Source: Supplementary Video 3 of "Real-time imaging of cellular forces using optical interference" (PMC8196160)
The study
The authors introduce WARP, a label-free method that maps the small forces cells exert. Cells sit on a soft elastic microcavity between two thin gold mirrors; light of two rapidly alternating wavelengths gives interference patterns from which local displacement of the top mirror is computed.

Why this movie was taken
It applies WARP to podosomes, µm-sized structures of macrophages. A primary human macrophage, derived from blood monocytes, was kept overnight in serum-free medium on a chip of about 5 kPa apparent stiffness. No drug treatment or fluorescent marker is described. The single panel is a false-colour map of vertical stress, not a picture of the cell: colour bar -15 (black/blue) to +15 (yellow/white) pascals, orange near zero. The paper does not say explicitly which sign means pushing into the chip. Displacement was converted to stress offline by finite element modelling, and a spatial Fourier filter removed the broad cell-wide indentation. Acquired at 17 fps, played about 30-fold faster; printed clock 0.00 to 114.66 s. Scale bar 10 µm.

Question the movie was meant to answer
Where under the macrophage is local stress exerted, how large is it, and does it change over time?

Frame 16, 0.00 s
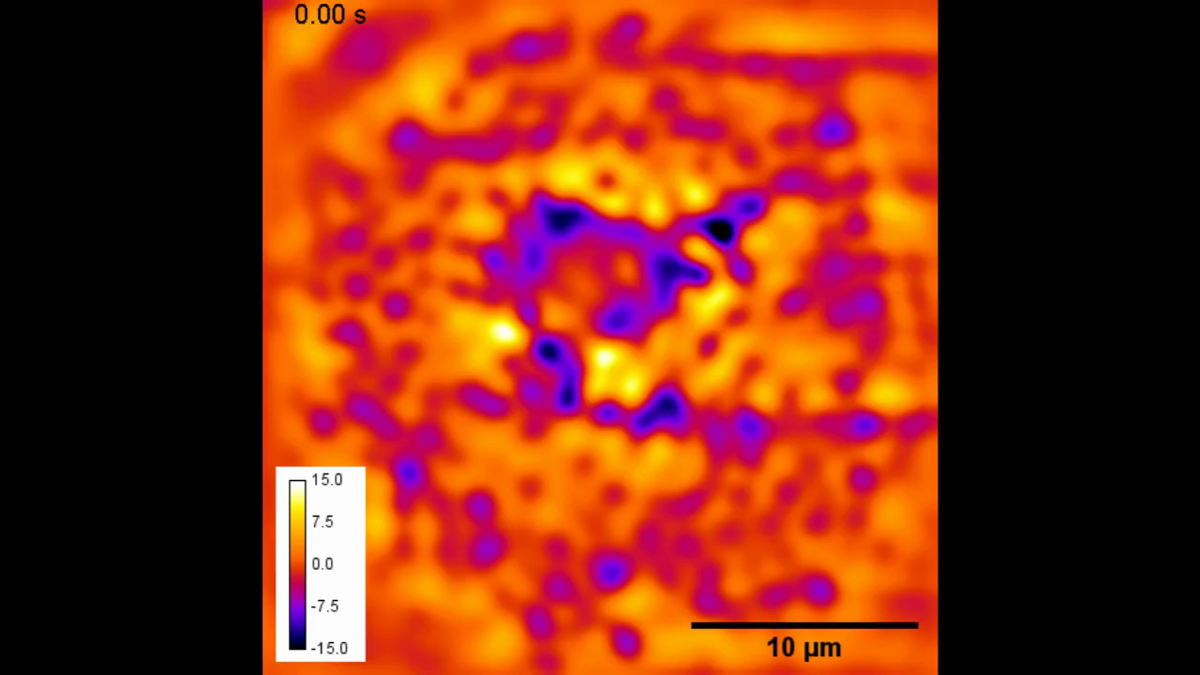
A primary human macrophage is pressing and pulling on its soft support through its adhesive underside, and the strongest stresses are gathered in an irregular, partly open network about 10-12 µm across. Within it, negative foci roughly 1-2 µm wide, some joined into short chains, reach about -10 to -15 Pa. Patches of positive stress lie close beside them, a few near the top of the scale.

This size fits podosomes, singly or in small clusters, though no actin marker confirms it. In other work, each podosome has a dense core of actin that pushes the membrane into the substrate, less by filament tips growing against it than by elastic energy stored in bent, compressed filaments (PMC9253342). A surrounding ring of integrins, talin and vinculin, linked to the core by radial actin cables, pulls upward to balance that push. The negative foci are therefore probably pushing cores and the positive flanks pulling rings. The sign is not stated, although fibroblasts in the same study give negative displacement beneath the cell body, as pushing would; the spatial filter can also create opposite-signed flanks.

Weaker foci outside the network, mostly around -5 to -9 Pa, could be less active podosomes or background, since the cell edge is not visible. The recording tests whether these sites hold steady force or fluctuate, as actin turnover and myosin contraction would predict; one frame cannot tell.

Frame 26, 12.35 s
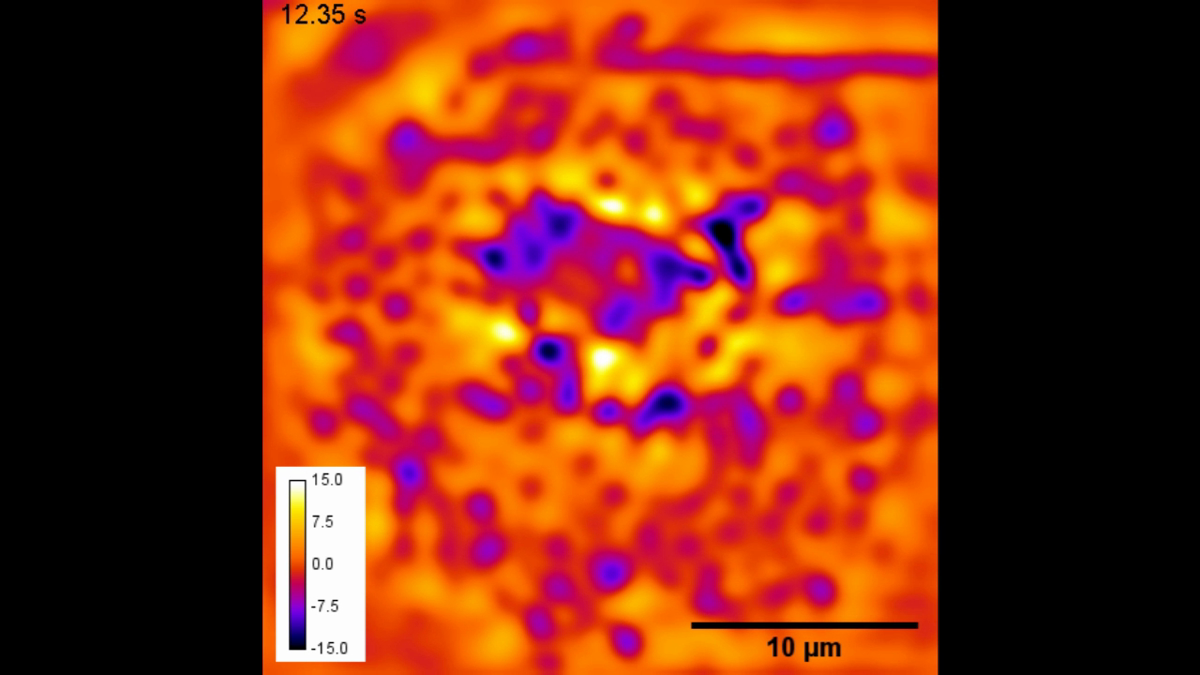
The macrophage is redistributing force among sites that stay almost in place, with different sites changing in opposite directions within 12 s. Beside the strongest focus, a neighbour about 2 µm away deepens steadily from roughly -8 to -13 Pa, and the two merge into one elongated stressed site. On the network's opposite flank, one focus strengthens similarly, from about -9 to -13 Pa, while another about 3 µm away weakens slightly, as does the lower end of the nearby chain. Positive stress along the network's upper border rises, and the negative bridge to the strongest cluster breaks.

In other work, macrophage podosomes last about ten minutes, and their core actin rises and falls roughly three times in that span (PMC5802837). Existing podosomes are therefore probably partway through such a swing, adjusting core actin against actomyosin tension, rather than assembling anew. First-neighbour podosomes in macrophages tend to fluctuate together (PMC5062568), so opposite changes this close suggest either load sharing through connecting actin cables or independent cycles.

Many weak foci far from the network, especially below it, barely change, which favours background over the less active podosomes I suggested earlier.

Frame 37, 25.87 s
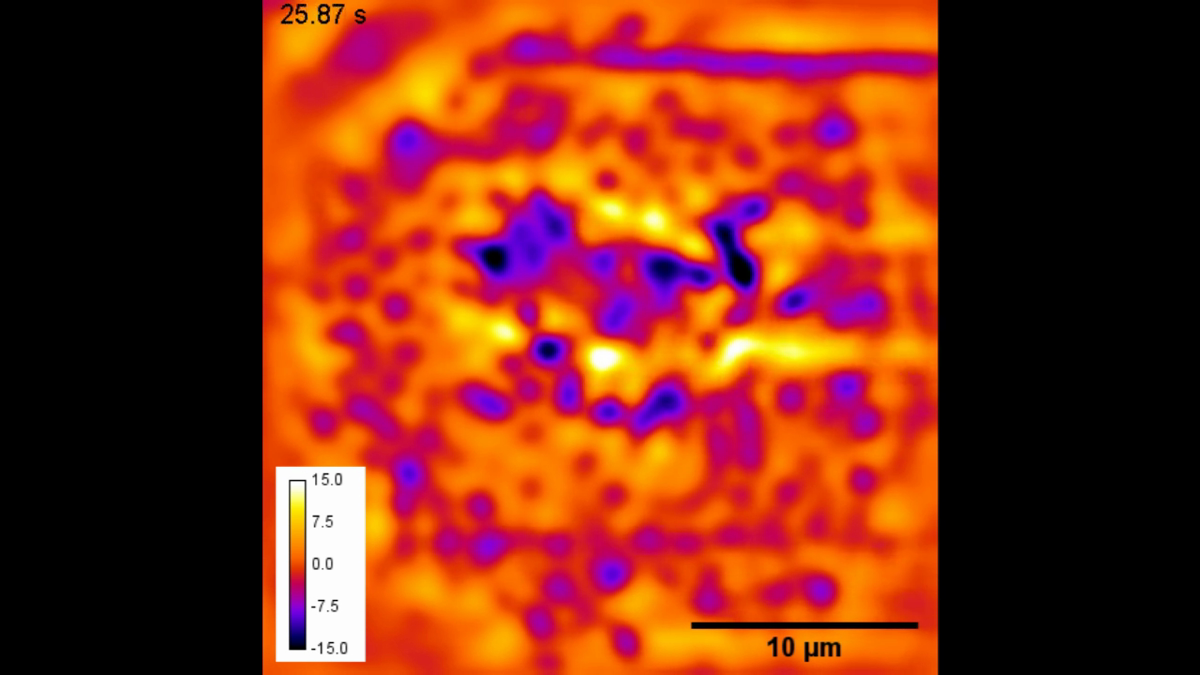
The macrophage keeps loading the same few sites rather than moving them. In the strongest pair, the lobe that was catching up reaches the bottom of the scale by about 17 s, while the outermost focus on the opposite flank deepens from -13 to -15 Pa and then holds there. Two central foci strengthen, one from roughly -12 to -14 Pa and a weaker one from -6 to -9.5 Pa, and the focus at the network's lower edge eases slightly.

Two sites thus keep loading in the same direction for about 17-20 s. That suits slow growth or compression of podosome cores against actomyosin tension better than random noise, though no site has yet completed a cycle.

The other lobe of the strongest pair seems to shrink, mainly after 24.7 s, but a whole straight strip of the map, from the network to the field edge, shifts toward positive in the same second. A long positive band appears lower down at the same time, beside parallel weak negative rows. In the study's fibroblast movie, such streaks start at a cell and run to the field edge where the software misreads a fringe transition. The band is therefore probably an analysis error, and the pair's apparent exchange of force is not secure.

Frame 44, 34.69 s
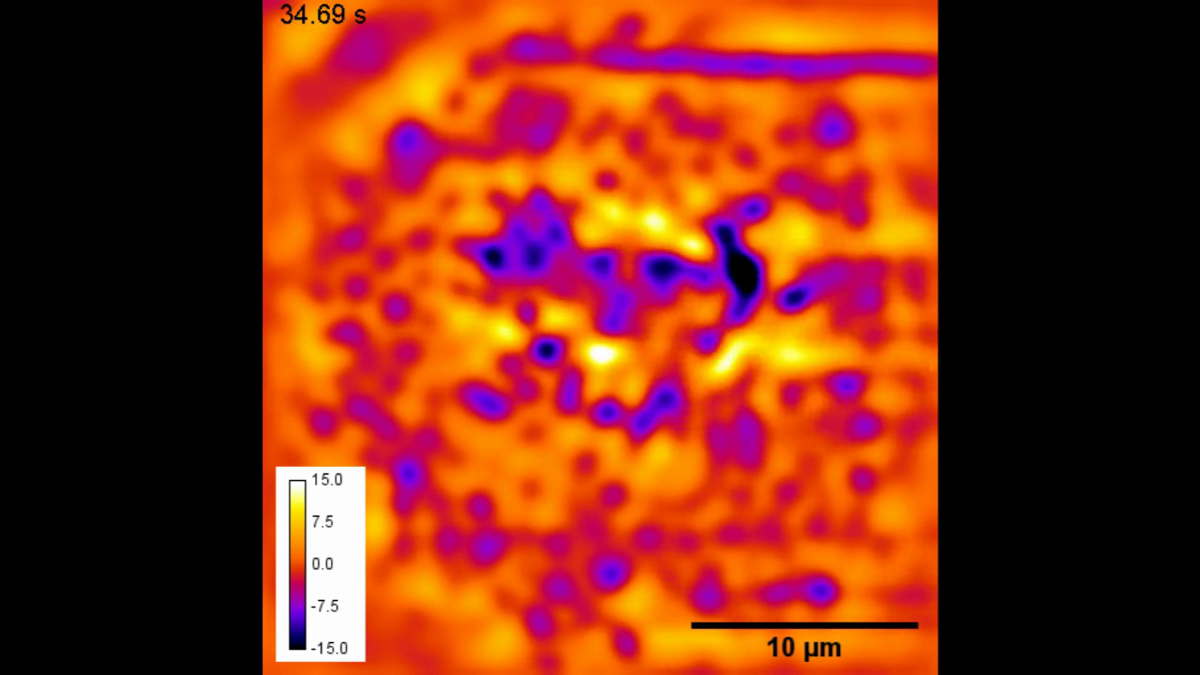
The macrophage extends its dominant loaded site while easing force on the opposite flank. A spot about 1.5 µm beyond the saturated lobe deepens from roughly -6 to -12 Pa between about 29 and 35 s, so the loaded site lengthens. It is probably a separate podosome core taking load next to one that was already loaded; spreading of a single core remains possible. A focus beside it continues its slow deepening, to about -12.5 Pa.

The outermost focus on the opposite flank holds near -15 Pa until about 32 s and then begins to ease, reaching -14 Pa, as a spot about 1.7 µm away strengthens from -10 to -12 Pa. This first turnaround supports podosome force that rises and falls, probably from shifting core actin and actomyosin tension, though a full cycle is still unseen.

Between about 31.8 and 33.5 s the positive band collapses and a weak spot below the dominant site appears to deepen to about -7 Pa. Both belong to straight strips that change by nearly the same 3-4 Pa all the way to the field edge, so the sudden event is most likely a fringe misreading rather than a cable or adhesion letting go. The misreading may be provoked by the nearby loading, since the streaks begin at the network.

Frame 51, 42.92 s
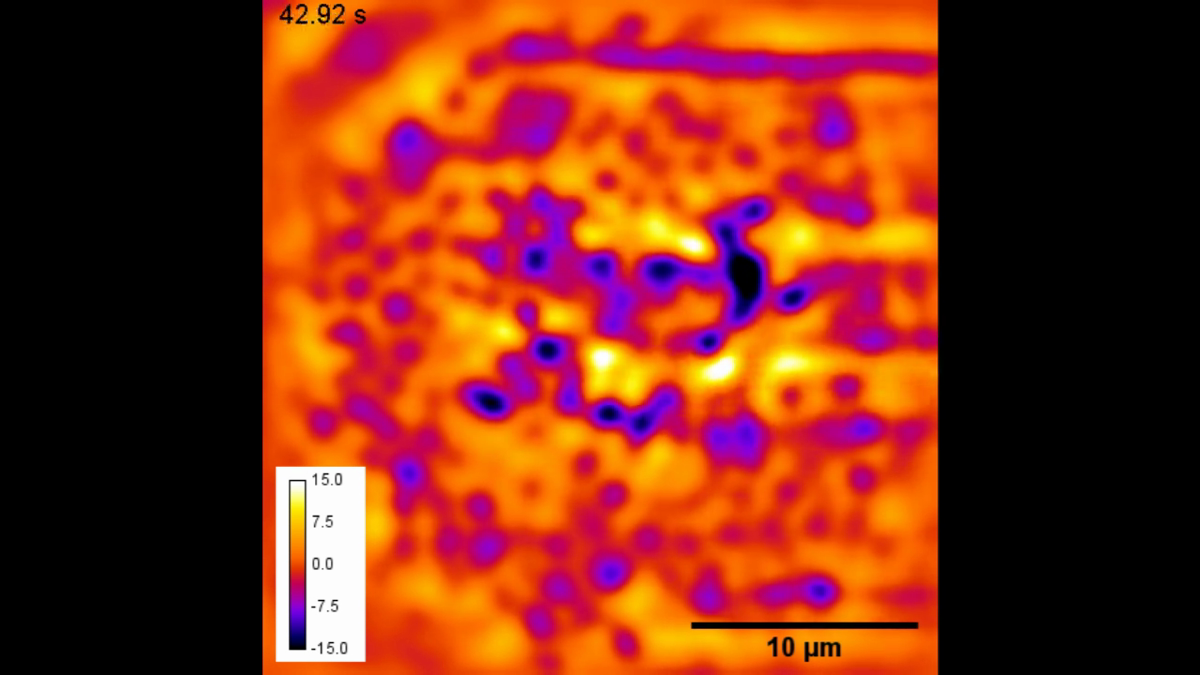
The macrophage is shifting load toward the network's lower edge as it releases the upper flank. Two lower-edge foci about 5.5 µm apart deepen together, from about -10 to -14 Pa, mainly after 37 s, and a short bar between them and the dominant chain passes its peak from one end to the other, a little over 1 µm away. The outermost focus on the opposite flank keeps easing, from roughly -14 to -8 Pa. Distant weak foci hold steady, so a drift of the whole map is unlikely. Reversals in both directions favour podosomes rising and falling out of phase, probably as core actin and actomyosin tension change, though no full cycle is established. The joint deepening of two separated sites suggests that some of them share a trigger, perhaps tension in the actomyosin network connecting them.

Below the dominant site, a small focus seems to deepen to about -13 Pa while the positive patch beside it intensifies. These are parts of two straight strips of opposite sign that reach the field edge, and the focus hardly changes relative to its strip. They should not be read as a pushing core with its pulling ring. The lower part of the dominant site does keep loading, to nearly -14 Pa, beyond what its strip explains.

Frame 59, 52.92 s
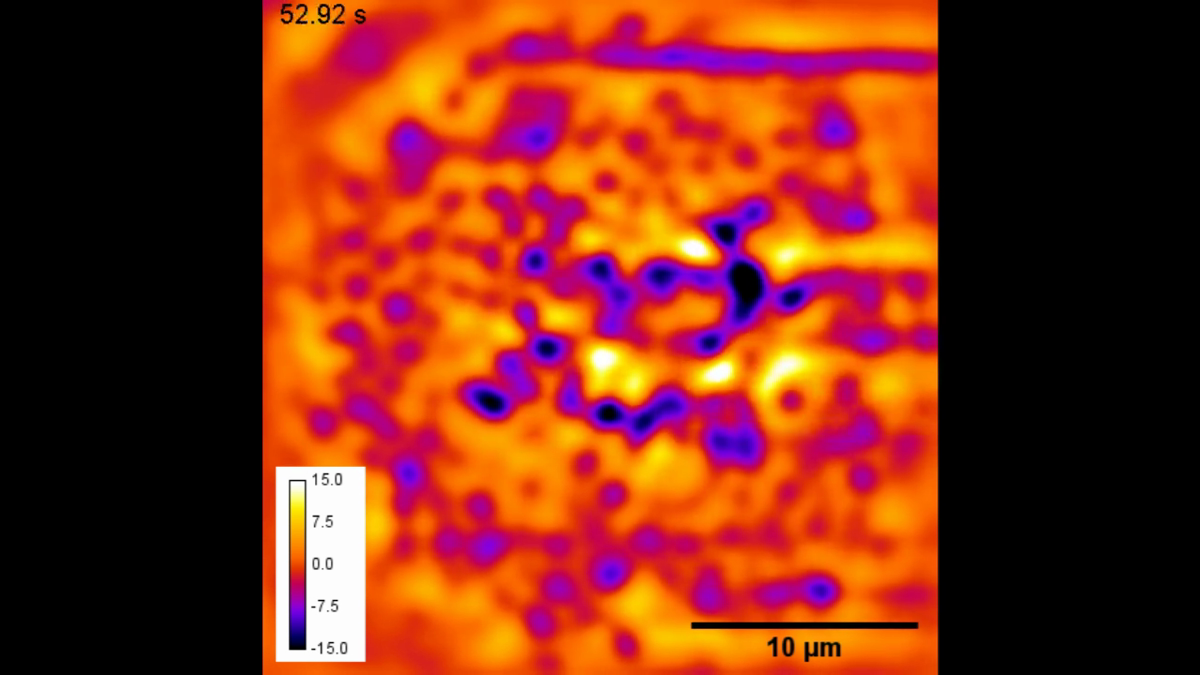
The macrophage continues to unload its upper flank while loading the lower outer side of the network. On the flank opposite the dominant chain, the outermost focus falls from about -8 to -4.5 Pa and the weak bridges around it fade. The two lower-edge foci that had just deepened stay near -15 Pa. The bar spreads toward the dominant chain, its near end strengthening from about -9 to -11.5 Pa, and a neighbouring pair farther out deepens gradually from about -9 to -11 Pa. The focus at the lower end of the dominant chain also gains slightly. Sites thus strengthen and weaken at nearly fixed positions, probably as core actin and actomyosin tension rise in some podosomes and fall in others.

The dominant pair's upper lobe appears to regain stress from about 47 s, but the strip containing it becomes more negative by a similar 3-4 Pa from well inside the network to the field edge. This is probably an analysis shift, so it does not show a podosome being reloaded.

A positive arc sharpens around a very weak spot below the dominant site. Its two limbs are the starts of straight bands that reach the field edge, so its resemblance to a podosome ring is not trustworthy.

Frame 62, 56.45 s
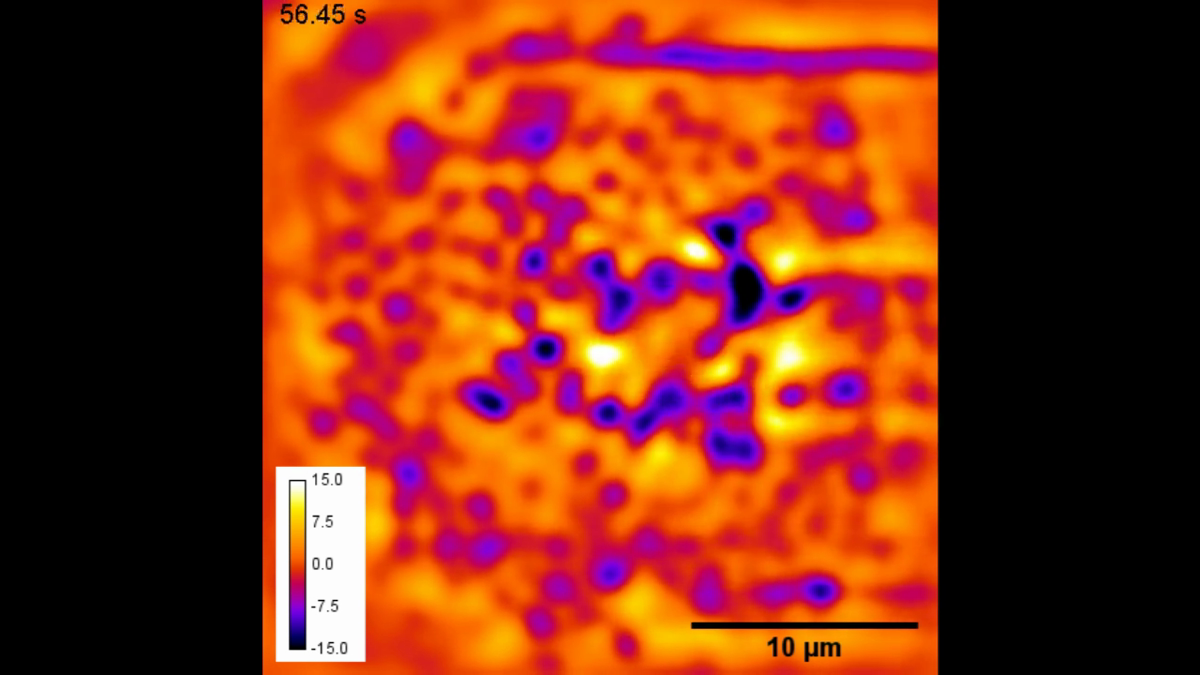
The macrophage probably loads one site quickly on the network's lower outer side, but most of the sudden change in this interval is not cellular. A focus about 2 µm from the deepening pair goes from roughly -5 to -12 Pa in 3.5 s. Some 3 Pa of that belongs to a straight strip reaching the field edge, which leaves about 4 Pa of local deepening. The pair itself continues its slow rise, to nearly -12 Pa. Fast core compression by actomyosin tension, or an existing podosome taking load from a neighbour, could do this; assembly of a new podosome is also possible.

The remaining jumps come in alternating positive and negative strips that switch together and keep almost constant strength out to the field edge. They account for the easing of the small focus below the dominant site, the weaker central stress, the deepening of the spot inside the arc, and most of the deepening beyond it. A fringe misreading explains this pattern better than coordinated podosomes would. The dominant site stays saturated and distant foci hold steady, so the error is confined to strips that begin at the network.

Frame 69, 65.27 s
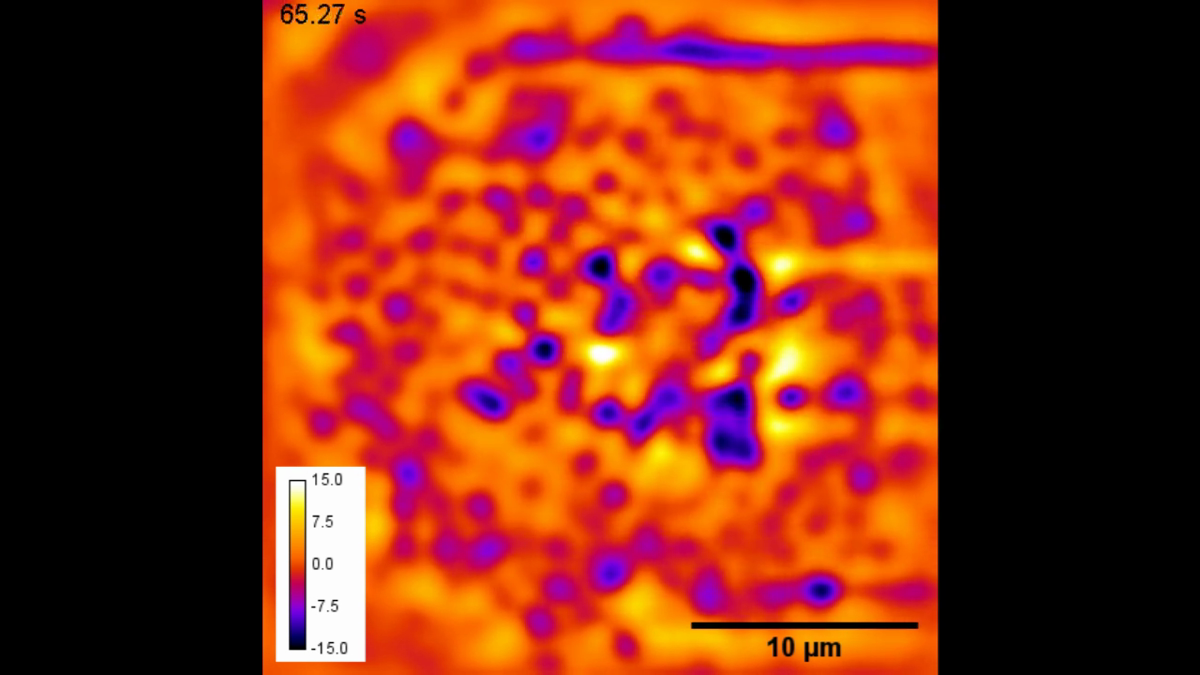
The macrophage is building force on the lower outer side and in the centre while unloading a flanking site. Along the lower edge, the recently loaded focus strengthens to about -14 Pa and the gap to its neighbour fills, so the two become one stressed patch. In the centre, one focus deepens from about -12 to the bottom of the scale, mostly around 60 s, and this change is local to it. The flanking focus roughly 2 µm beside the dominant site fades from about -14 to -10 Pa, most of it beyond any shift of its strip, and the older lower-edge foci ease by 1-2 Pa. Closely spaced podosomes could exchange load through actomyosin links, but independent cycles of core actin and tension remain possible.

The dominant lower lobe narrows and shows two peaks about 1.4 µm apart. The neck between them lies in a strip that shifts by 3-4 Pa across the map, so the lobe has not clearly unloaded, and the fading of the lower central focus, in the same strip, is equally doubtful. The two peaks themselves are probably real and probably two podosomes, because one loaded before about 17 s and the other only after about 29 s.

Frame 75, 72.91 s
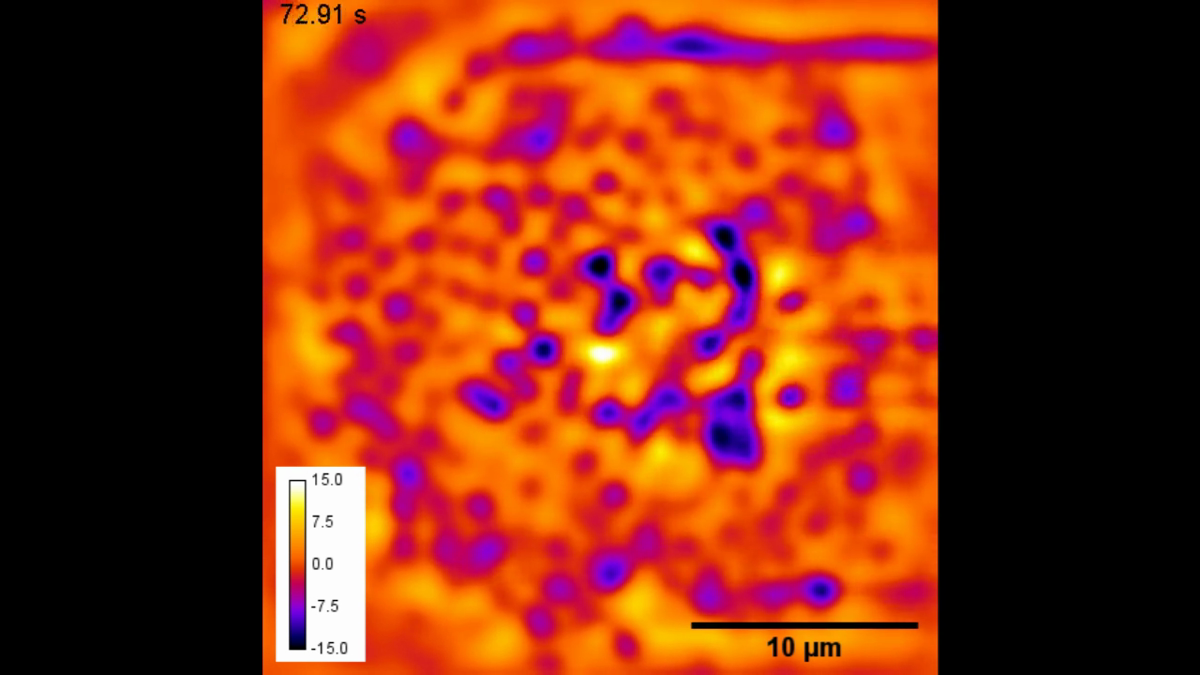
The macrophage concentrates force in the centre and on the lower outer side, while its upper flank and a flanking site go on easing. In the centre, the lower focus deepens from about -11 to -14.5 Pa, mostly between 68 and 71 s, beside a neighbour that stays saturated, so two podosomes less than 2 µm apart are now strong together. That would fit neighbours coupled by actomyosin, although a misread strip begins close to the lower focus. The upper end of the lower-edge patch holds near the bottom of the scale from about 66 to 71 s. The flanking focus beside the dominant chain weakens further, by about 2 Pa beyond the shift of its strip.

On the side facing the positive band, the lowest peak of the dominant chain seems to fall within seconds from near -15 to -10.5 Pa, as a focus 2 µm away deepens from roughly -8 to -12 Pa. Straight strips through both reach the field edge and switch by similar amounts at the same moment, as does the strip through the upper end of the lower-edge patch when it appears to ease. These steps are probably analysis errors, not podosomes relaxing or trading load; relative to their strips, these sites hold nearly steady.

